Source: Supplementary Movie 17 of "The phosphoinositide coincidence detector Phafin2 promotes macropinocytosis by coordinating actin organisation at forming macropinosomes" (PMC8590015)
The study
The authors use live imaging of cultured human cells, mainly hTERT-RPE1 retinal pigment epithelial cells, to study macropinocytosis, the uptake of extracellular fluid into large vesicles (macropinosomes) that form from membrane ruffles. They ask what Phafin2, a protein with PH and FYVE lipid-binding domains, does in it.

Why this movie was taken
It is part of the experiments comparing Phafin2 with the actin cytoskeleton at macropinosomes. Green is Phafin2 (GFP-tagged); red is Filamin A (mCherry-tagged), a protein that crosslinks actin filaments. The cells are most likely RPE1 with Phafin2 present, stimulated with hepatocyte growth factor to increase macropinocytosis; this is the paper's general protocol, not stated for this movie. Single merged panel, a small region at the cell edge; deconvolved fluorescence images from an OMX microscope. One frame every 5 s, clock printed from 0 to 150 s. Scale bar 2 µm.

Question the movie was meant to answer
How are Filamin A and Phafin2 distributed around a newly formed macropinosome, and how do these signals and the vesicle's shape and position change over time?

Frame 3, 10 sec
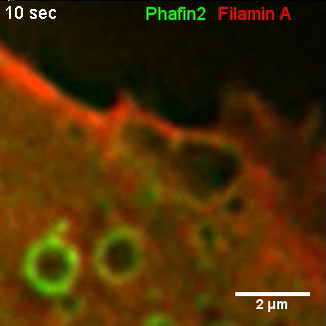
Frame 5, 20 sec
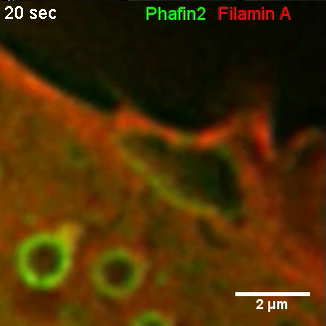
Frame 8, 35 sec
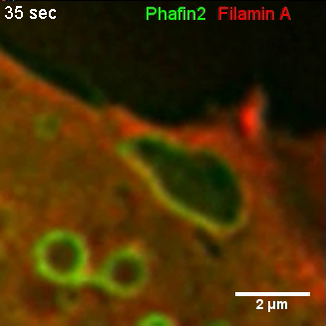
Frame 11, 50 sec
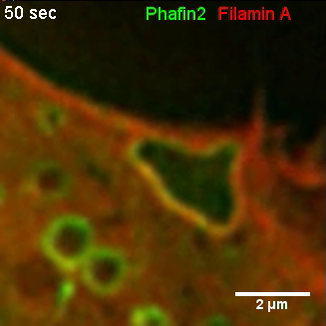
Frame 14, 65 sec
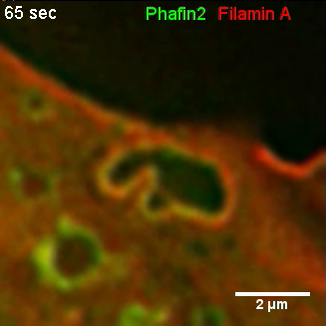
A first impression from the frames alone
Filamin A builds on a membrane that already carries Phafin2. Seen: Phafin2 lines this wall at 20 s while Filamin A is barely above cytoplasm. Filamin A then climbs through 50 s while Phafin2 stays level. A vesicle only shedding inherited cortex should lose Filamin A from the start. Inference: the early Phafin2 phase contains a step of new actin crosslinking or cortical capture before both proteins are lost. Whether Phafin2 permits, causes or merely precedes it is unknown.

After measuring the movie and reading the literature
Filamin A joins internal vesicles late, without Phafin2
On one newly swallowed fluid vesicle the actin crosslinker Filamin A doubled after Phafin2 had levelled off, and two well-focused vesicles in cells lacking Phafin2 also gained Filamin A from almost none, so a late build-up can happen without Phafin2.

Limits first. The Phafin2-then-Filamin A order rests on one vesicle in one plane; no other movie carries both probes, and the paper's own 46-vesicle mean runs the other way, with Filamin A high at time 0 and falling after the Phafin2 peak. Cause was not tested.

A macropinosome is born inside actin-rich cortex, so one expects Filamin A to be inherited and then lost. The first reader saw it increase on a wall already carrying Phafin2. Along that wall Phafin2 reaches half its maximum at about 24 s and Filamin A at about 37 s. From 20 to 35 s both rise at a constant ratio while the wall sharpens, which sealing or focus alone could produce. From 35 to 50 s Filamin A doubles above cytoplasm (27 to 54) while Phafin2 stays at 60. Bleed-through, global brightness, a local ruffle and an 11% loss of area are too small to explain that. Cortex entering the plane is not excluded. The first lobe appears at 55 s and squeezing follows.

Does this need Phafin2? In the knockout panel of Movie 18, two of three hand-picked vesicles, well focused throughout, go from almost no rim to a clear one in 25-30 s (excess 3 to 133, and 6 to 51). The third does the same but may be entering focus. So Phafin2 is not strictly required. Whether it changes the size or length of the coat cannot be told: WT and knockout panels are scaled differently. The one WT vesicle measured was coated early and then shed its coat, as the paper says.

F-actin gives partial support. In Movie 16 one large Phafin2-positive vesicle regains Lifeact before crumpling (22 to 134) while Phafin2 falls slightly; a smaller one also rises, but so does its Phafin2; and the large one had an earlier, smaller bump with no collapse. Movie 15 shows the same vesicles. That the main-movie Filamin A follows new F-actin is inference.

The paper reports coating, loss, and 'retained' Filamin A in knockouts. Fig. 6i starts after the rise. The knockout strip in Fig. S5b goes from strong label to a weak rim to a bright one, without comment on the last step.

Nearest outside paper: actin flashes on internal phagosomes (PMC2920849). A timed actin phase on macropinosomes is also known (PMC8236918). What is left is a late Filamin A gain on nascent macropinosomes, possible without Phafin2: a new case of a known kind, seen in few vesicles. Decisive test: blind-scored, cytoplasm-subtracted single-vesicle tracks in volumes, WT and knockout, with Filamin A and F-actin together.

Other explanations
1. Wall coming into focus or upright on sealing: fits 20-35 s and perhaps knockout vesicle B; does not fit 35-50 s, when only red rises. About 15% as the whole story.
2. Existing cortex captured or swinging into the plane rather than new assembly: not excluded in a single plane, above all in the main movie, where the vesicle lies under the cortex and lumen red is falling. Even wall signal at 50 s and complete rings on knockout A and C argue against. About 20%.
3. Passive compaction: 11% area loss against a doubling, Phafin2 not concentrated; knockout A exceeds compaction. About 3%.
4. Phafin2-dependent crosslinking: as a strict requirement, contradicted by 2 knockout vesicles; a modulating role is untested.
5. Bleed-through, bleaching, display scaling: controls in checks argue against. About 2%.

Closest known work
PMC8590015 (source, opened): same vesicles; reports coating, loss and knockout retention, not a late gain.
PMC2920849 (opened), nearest outside paper: actin 'flashes', transient Arp2/3-dependent cages lasting 1-2 min on already internal phagosomes; cites the same on Listeria and latex-bead phagosomes. Same: late coat on an internal vesicle. Differs: macrophages, long after uptake, no Filamin A or Phafin2. Left as new: Filamin A gain on nascent macropinosomes, including without Phafin2.
PMC8236918 (opened): Lifeact precedes CYRI-A by 36 s on nascent macropinosomes and overlaps for 54 s. Differs: one actin rise, no crosslinker.
PMC8325962 and PMC8355319: abstracts only; neither mentions late Filamin A.

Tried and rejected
First profile capped the peak search at 7 px and cut off the wall maximum; replaced by ridge-following profiles. Whole 20-50 s reading rejected: ratio flat until 35 s. Knockout A frame 36 dropped: the tracker jumped from a neighbouring dark object, (767,360) to (776,377). Knockout C before frame 58 dropped: the centre jumped between two lobes. Knockout B kept only as ambiguous (pale lumen at start). Comparing WT and knockout coat strength rejected: the panels have different display scaling (WT lumen clipped to 0). WT vesicle not counted as a gain from bare: excess 26-60 early, one low point of 27 at 315 s, peak 77, then loss to about 15. Small Lifeact vesicle frame 23 dropped (segmentation failed). Movie 15 rejected as independent. Vesicles were chosen by eye; no frequency is claimed.

